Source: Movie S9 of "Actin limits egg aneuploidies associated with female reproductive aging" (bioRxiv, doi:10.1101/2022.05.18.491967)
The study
The authors work with mouse eggs arrested in metaphase II and ask how the actin cytoskeleton, spindle microtubules and the cohesin that links sister chromatids at their centromeres bear on chromatid behaviour, in connection with female reproductive ageing. They use drugs, antibody-directed protein degradation and live imaging.

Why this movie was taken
It shows the complete-degradation version of their Rec8 TRIM-Away method. Rec8 is a cohesin subunit. A young egg expressing the ubiquitin ligase TRIM21 is microinjected with concentrated Rec8 antiserum so that Rec8 is sent for degradation; the partial version uses much more dilute antiserum. No cytoskeletal drug is named for this movie. Magenta is H2B-mRFP, marking chromosomes. The grey channel is not explained. Single panel, one egg, confocal imaging with z-sections 1.5 µm apart, one frame every 5 min; the printed clock runs from 0 to 180 min. The interval between injection and 0 min is not stated. Scale bar 10 µm.

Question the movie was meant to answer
What do the chromosomes do over three hours in a metaphase II egg whose Rec8 has been targeted for complete degradation?

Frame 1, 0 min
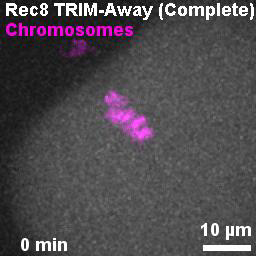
This mouse egg is held in metaphase II, its chromosomes gathered at the equator of a spindle that is not labelled here. Normally each chromosome is a pair of sister chromatids joined near their centromeres by Rec8 cohesin. Spindle microtubules pull the sisters toward opposite poles, cohesin resists, and that balance of tension keeps the plate steady. The arrest holds because cytostatic factor restrains the APC/C, so separase stays inhibited until fertilisation. TRIM-Away bypasses separase: TRIM21 binds the antibody on Rec8 and directs the complex to the proteasome. The experiment therefore asks what chromatids do when their linkage is removed while the egg should still be in a metaphase state.

At 0 min the chromosomes still form a compact plate, about 14 µm long by H2B-mRFP, with no two separating sets. The plate stands roughly perpendicular to the nearby cortex, implying a spindle lying parallel to it, as is usual in mouse eggs. The fainter chromatin outside the egg is probably in the first polar body. One cluster at the cortical end sits slightly apart, which could be early loosening or ordinary unevenness. Because the time since injection is unknown and sisters are not resolved, an aligned plate does not show that Rec8 is still intact.

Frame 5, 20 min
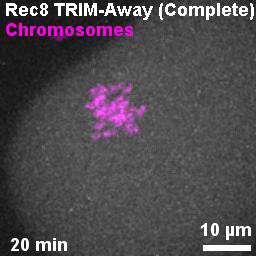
The egg is losing its metaphase plate, most likely because Rec8 cohesin no longer holds the sister chromatids against spindle pull. The chromosomes stay tightly aligned at 5 min. By 10 min chromatin projects from one face of the plate, by 15 min pieces lie off both faces, and by 20 min chromatin spans about 13 µm along the presumed spindle axis, with a central mass remaining. Departure toward both poles fits sisters being drawn apart by their own kinetochore microtubules.

The staggered exit differs from normal anaphase, in which separase cuts cohesin on all chromosomes almost together and two coherent sets move apart. Here linkages probably fail one by one as degradation proceeds. Accidental egg activation is less likely but not excluded, and single sisters are not resolved.

The slightly separate cluster at 0 min had rejoined the plate by 5 min, so it was probably ordinary unevenness.

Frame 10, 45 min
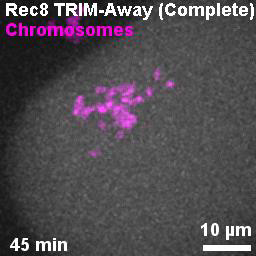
The egg's chromosomes are breaking up into a scatter of small condensed bodies instead of completing an anaphase, so its spindle is probably handling chromatids that have lost their partners. The mass loosens into clusters at 25 min, when a first body lies just off its lower-left side; by 30 min that body stands clearly alone while the rest partly regathers. From 35 min more bodies leave on both sides, and by 45 min outliers lie off both ends of the presumed spindle axis, about 21 µm apart, while much of the chromatin stays central. Many bodies are small enough to be single chromatids, though the sisters are not resolved.

A lone chromatid has one functional kinetochore and cannot biorient in the usual way. Its attachments probably lack tension, detach and re-form, so chromatids could be drawn poleward or back toward the middle; at 5 min intervals I cannot follow individuals to confirm reversals.

With no two coherent sets and no visible decondensation, accidental activation looks less likely, and the egg has probably kept its metaphase II arrest.

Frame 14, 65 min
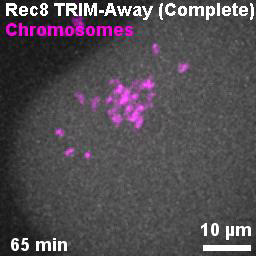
The egg's spindle no longer holds all its chromatin together, most likely because chromatids without partners are pulled to its poles or beyond. The cluster on one side breaks away from the central mass by 55 min and spreads into separate small bodies by 60 min. Outliers on the two sides now lie up to about 30 µm apart and fan out sideways too. Mouse spindles averaged 33 µm at prometaphase II in one study (PMC6680117), but the labelled spindle in a microtubule-stabilised egg of the present study is only about 23 µm long, so the outliers could sit near the poles or several micrometres past them. One lone body has barely moved since 45 min and its neighbours settle after 60 min, so they are probably held near a pole or have lost attachment to the spindle. With microtubules and actin unlabelled, I cannot separate these.

Most chromatin stays central, gathering into a denser band at 55 min and loosening into distinct bodies by 65 min. Unstable attachments and pushing along chromosome arms could return chromatids to the middle, though some pairs may still be linked. The chromatin remains condensed, consistent with continued arrest.

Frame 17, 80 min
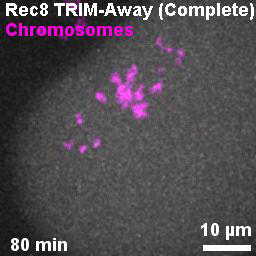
The egg's spindle is probably still bipolar and sorting chromatids between its poles and its middle, since the scatter has stopped lengthening: the extremes are about 30 µm apart, against 29 µm at 65 min. Chromatin leaves the upper face of the central mass at 70 to 75 min, and the far group on that side grows from two resolved bodies to about four. Opposite, a small body below the mass at 70 and 75 min is gone by 80 min, when a new one lies about 4 µm farther out; if these are the same, it moved at nearly 1 µm/min, a plausible kinetochore-driven speed.

Each end group forms a row roughly 6 µm wide, which would fit the broad, acentriolar poles of mouse egg spindles. Complete detachment of the outliers, left open earlier, now looks less likely.

The centre splits into two clumps at 75 min, then tightens by 80 min with bodies projecting from it, so chromatids, or some still-linked pairs, continue to be held there. Chromatin stays condensed.

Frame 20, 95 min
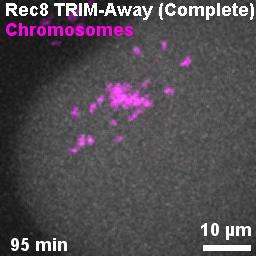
The egg's spindle is probably still drawing chromatids out of its middle while most remain there, so the scatter changes without becoming anaphase. Bodies projecting from the central mass regather into a tighter band at 85 min, then chromatin loosens mainly from the opposite face, leaving several new bodies there by 95 min. One isolated body appears to move steadily outward, about 6 µm in 15 min, as a kinetochore pulled toward one pole might. Another, on the far side, barely moves after 85 min despite lying short of the outermost group, suggesting opposing forces or weak attachment.

The extremes remain about 30 µm apart, consistent with a spindle of stable length, but each outer scatter has widened to about 10 µm. My earlier link between the 6 µm rows and broad poles was therefore too specific; some bodies may lie beside the poles or be loosely attached. Chromatin stays condensed, favouring continued arrest.

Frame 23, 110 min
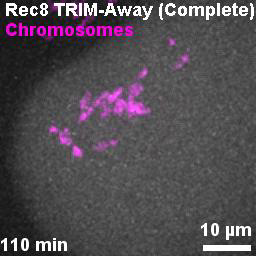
The egg's spindle is probably shuttling unpaired chromatids in both directions. On the side away from the lower-left group, a body beside the central mass moves inward at 100 and 105 min and has apparently merged by 110 min. Another, out near the cortex, seems to have moved about 5 µm back toward the mass by 100 min. This is the first good support for the reversals I proposed, as expected if attachments without tension release and re-form, though identities are inferred between frames.

Chromatin meanwhile leaks toward the lower-left end. That group grows to about seven bodies by 105 min, then draws into a row about 7 µm long lying nearly across the presumed spindle axis. This again fits capture near a broad pole. The central mass loosens to about 14 µm, and several of its bodies lie elongated roughly along the axis, perhaps chromatids with arms trailing behind pulled kinetochores.

The extremes remain about 30 µm apart and chromatin stays condensed, so there is still no coherent anaphase.

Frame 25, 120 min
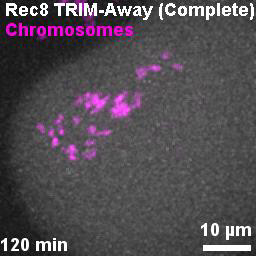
The egg's central chromatin is losing more bodies to the lower-left half, so few linkages probably still hold there. At 115 min, that side of the mass loosens into separate bodies leading toward the outer group, and by 120 min about eleven lie between the mass and that end, against about six at 110 min. The opposite group has only about four. Overlap makes counts approximate, but such imbalance fits unpaired chromatids choosing poles independently, unlike anaphase, where sisters divide equally.

The whole scatter also begins to slide. Its two ends and its middle all move about 2 µm toward the lower-left, so the outermost bodies on the smaller side, which appear to fall back, are probably carried with the spindle rather than reversing within it. One body there instead seems to creep outward about 2.5 µm in 10 min, against that motion. The lower-left row has spread to roughly 12 µm, so it was only transient.

The remaining centre parts into two clumps oblique to the presumed axis. A similar split at 75 min closed again, so this is probably not anaphase. The extremes stay about 30 µm apart and chromatin remains condensed.

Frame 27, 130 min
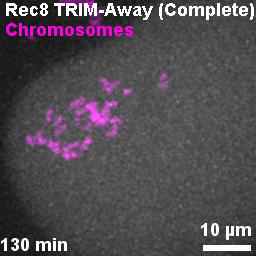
The egg's spindle is still redistributing chromatids without dividing them into two sets. The oblique split at 120 min closes by 125 min into an irregular band, so it was not the start of anaphase. By 130 min that band tightens into a smaller core with several elongated bodies projecting from it, probably chromatid arms lying along microtubules or trailing behind pulled kinetochores. A projection toward the upper cortex at 125 min stands free as a V-shaped body by 130 min, a likely new departure.

The slide that began by 120 min continues faster: the midpoint of the scatter moves about 3.5 µm toward the lower-left in 10 min. The core and the outermost upper pair travel together, about 15 µm apart, while the polar body chromatin and most of the egg margin move much less. The spindle has therefore probably moved as a unit along the cortex, although the egg turning beneath its polar body cannot be excluded. One body between core and pair does approach the core, by about 3 µm, which still fits unstable attachment.

Opposite, the larger group collects into an arc about 13 µm wide, perhaps around a broad pole, with others lying inside it. Chromatin stays condensed.

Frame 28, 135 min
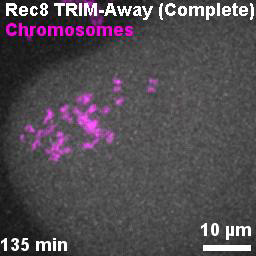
The egg's spindle is probably shifting as a unit while still re-sorting chromatids within it. The central core and the outermost upper pair both move about 2.5 µm toward the lower-left cortex and stay about 15 µm apart, and the chromatin extremes remain about 30 µm apart. The egg outline and polar body chromatin hardly move, so this is likelier to be spindle movement inside the egg than drift of the egg itself; cortical actin could contribute, but it is not visible here.

Allowing for that shift, one body near the upper group has hardly moved within the spindle. The V-shaped body is gone: a two-part body about 4 µm farther out may be the same chromatin, but another cluster nearer the core could be too. A projection from the core has probably become a free body. Opposite, the broad arc breaks into a compact clump and looser bodies, so it was a transient arrangement. A small core persists and chromatin stays condensed.

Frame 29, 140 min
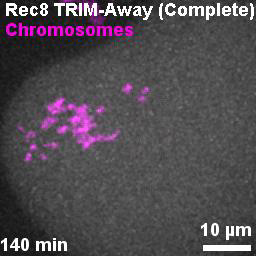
The egg's spindle is probably pulling some chromatids back into its middle while continuing to draw others out. The core, small at 135 min, is now a denser irregular band about 9 µm long. Meanwhile the compact clump in the lower-left group is gone, leaving about seven small scattered bodies at that end. Several chromatids have probably moved inward, as unstable attachments would allow, though too many moved in 5 min to trace each one, and tilting of the spindle could add overlap.

A strand about 6 µm long now extends from the core toward the upper half. It may be a stretched chromatid or several in a row, with kinetochores pulled ahead of trailing arms. The three bodies near the upper group have rearranged, and one body now lies only about 3.5 µm from the outermost pair.

That pair has again moved about 2.4 µm toward the lower-left, and the fringe at the opposite end reaches about 2 µm farther along the axis, so the scatter keeps its length along that axis, about 27 µm, and the spindle is probably still sliding as a unit. The centre of the chromatin follows by only about 1 µm, which fits a net return of chromatids toward the middle. Chromatin stays condensed, without two coherent sets.

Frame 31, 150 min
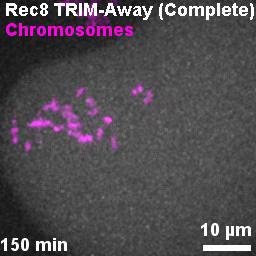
The egg's spindle is probably drawing chromatids from its middle toward the upper pole as well, so the lower-left bias was not lasting. The dense core opens into a looser mass by 145 min. By 150 min only a narrow oblique chain about 8 µm long remains, with about six bodies fanned along its upper side where there had been one plus the strand. The strand has gone: a faint free body lies near where its tip was, so the strand was probably several chromatids in a row. With about four bodies in the far upper group, the two halves now hold roughly similar numbers. Staggered departures and condensed chromatin still argue against anaphase.

The slide has now stopped, after carrying the scatter about 9 µm along its axis since 110 min, and the line joining the outer groups has turned by about 10°, suggesting modest spindle rotation. The egg margin beside the lower-left group has advanced too, by about 5 µm since 90 min, and curves more tightly, while the margin below it has not moved. Chromatin close to the cortex of mouse eggs induces an actomyosin cap (PMC3179692), so the cortex is probably bulging over the arriving chromatids, though a turning egg could look similar. The extremes stay about 29 µm apart.

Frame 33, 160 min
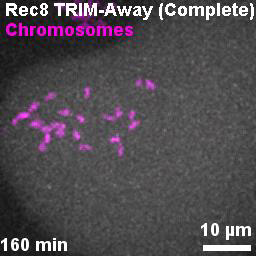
The egg's spindle has probably lost its last stable band of central chromosomes, so little Rec8 linkage is likely to remain. The oblique chain is gone by 155 min, leaving a compact cluster about 3 µm toward the lower-left end. By 160 min this loosens into a branching string, and the old centre holds only scattered bodies with a gap of about 5 µm beside them. Two bodies on the upper side seem to move roughly 5 µm outward over the interval, while one flanking the scatter barely shifts, as expected of chromatids attached independently.

About 24 bodies are now distinguishable. A mouse metaphase II egg normally has 20 chromosomes, so some sisters have probably separated, though overlap and lobed shapes make the count approximate. A faint body at 155 min lies at the very edge of the field, so a chromatid or two may be out of view and the span of about 30 µm is a minimum. Around two-thirds of the chromatin lies on the lower-left side of the gap, so the near balance at 150 min did not last. That unevenness and the condensed chromatin still argue against coherent anaphase, though the gap could close again.

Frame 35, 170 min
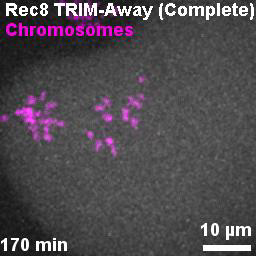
The egg's spindle has probably cleared most chromatids from the zone between a compact lower-left group and a looser upper group, though not by a synchronous anaphase. The gap seen at 160 min is bridged at 165 min by about six scattered bodies. By 170 min a new gap of about 4.5 µm lies nearer the lower-left end. Two of the bridging bodies appear to shift about 3 µm toward the upper half while others probably join either group, as independent attachments would allow.

The lower-left group tightens to about 10 µm across, with one outlier apparently moving nearly 2 µm farther toward the cortex, to the edge of the field, whereas the upper group stays spread over about 18 µm. Each now holds roughly 12 to 14 bodies, so the imbalance at 160 min has faded, though crowding may hide more in the compact group. Near-equal numbers could suggest division, but the centres of the two groups stay about 17 µm apart and the chromatin stays condensed, which favours arrest. The cortex cannot help decide: the margin facing the lower-left group, which had bulged outward by 150 min, now lies outside the view, so a protrusion there would be missed.

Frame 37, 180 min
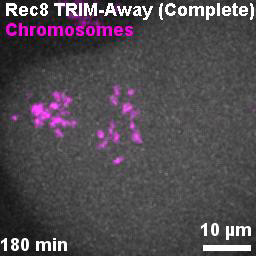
The egg ends the three hours with its chromatids in two loose groups, probably still scattered by a persistent spindle. The gap between them has stayed open since 170 min, about 4 to 5 µm wide, so it is more lasting than earlier ones. Yet the groups do not move apart as they would in anaphase: their centres come closer, from about 17 to 14 µm, the lower-left group and its outlier shift about 2 µm inward, and the extremes shorten from at least 30 to about 27 µm. That shared motion suggests some of the outlier's earlier approach to the cortex was also group movement. Slight spindle shortening, or tilt out of the imaging plane, could explain it.

Chromatids keep rearranging within each half. A strand about 5 µm long in the compact group at 175 min is gone by 180 min, and the opposite group draws into a ragged band across the axis. Chromatin remains condensed and no cleavage furrow is seen between the groups, favouring continued arrest; whether the cortex facing the lower-left group has begun to form a second polar body cannot be judged, because most of it is out of view. Overall, losing Rec8 probably allows sister separation, but not the coordinated segregation of a normal anaphase.

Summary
A metaphase II egg holds its plate steady because Rec8 cohesin resists the spindle pulling sister chromatids toward opposite poles. Here the plate is compact at 0 and 5 min, then from 10 to 20 min chromatin leaves it on both faces, probably as Rec8 linkages fail one after another. By 45 min small condensed bodies lie far to either side. By 60 to 80 min they span about 30 µm, and that span then stays near 28 to 32 µm until late, as expected if a bipolar spindle persists, although it is unlabelled. A central mass repeatedly loosens and regathers while bodies move outward and, apparently, sometimes back, which fits unstable attachment of single kinetochores. Between about 110 and 140 min the whole scatter slides about 9 µm toward the lower-left, and the nearby egg margin bulges outward. The last narrow central chain is gone by 155 min. From 170 min there are two loose groups with a gap between them, and the span shortens to about 27 µm by 180 min. Chromatin stays condensed. No second polar body is seen, but the margin facing the lower-left group is out of view late on.

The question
The chromosomes leave the plate, break up into many small bodies and keep rearranging for nearly three hours, ending in two loose groups that do not draw apart. The movie answers this clearly for overall behaviour: compare the plate at 0 min with the scatter at 80, 120 and 150 min and the groups at 180 min. It answers only partly at the level of mechanism. About 24 to 28 bodies are distinguishable late on, more than the 20 intact chromosomes normally expected but short of 40 chromatids, so complete sister separation is likely but not shown. Rec8 is not measured, and this is one egg with no control antibody, so the link to Rec8 loss rests on the method. Companion eggs of the same study help. Another fully degraded egg (Movie S10) also scatters to about 30 µm by 80 min, yet keeps a central mass at 180 min, so timing varies. A partially degraded egg (Movie S5) keeps most chromatin in a plate. Fully degraded eggs given SiR-Tubulin or SiR-Actin (Movies S13 and S11) scatter far less, so losing cohesin permits scatter but the cytoskeleton governs it.

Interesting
1. Chromatin persists centrally until about 150 min, with apparent inward movements at 100 to 110 and 140 min. Single chromatids may be returned by attachment turnover, as isolated chromatids in fly embryos are reported to cycle between attachment and detachment (PMC6168270), or by pushing on their arms; some pairs may also remain linked. In a partially degraded egg (Movie S6), bodies off the plate at 170 min have largely rejoined it by 180 min. Moderate confidence. Test: track labelled kinetochores and microtubules at shorter intervals, with Aurora B/C inhibited.

2. The chromatin slides about 9 µm, its axis turns by about 50° between 80 and 180 min, and the margin beside the lower-left group advances about 5 µm between 90 and 150 min while the margin below it and the polar body chromatin hardly move. The spindle could be moving along the cortex with a chromatin-induced actin cap bulging over it, or the egg could be turning beneath its polar body. In human cells, chromosome scattering during long metaphase arrest is also accompanied by spindle rotation (PMC3149067). High confidence in the movement, low in its cause. Test: label actin, tubulin and membrane, correct for egg rotation, then disrupt actin.

3. The final groups look nearly equal, with about 54% of the chromatin area in the lower-left one, although it held about two-thirds at 160 min. This could be chance, or sisters could retain a bias toward opposite poles. Low confidence. Test: identify sisters with chromosome-specific centromere labels across many eggs.

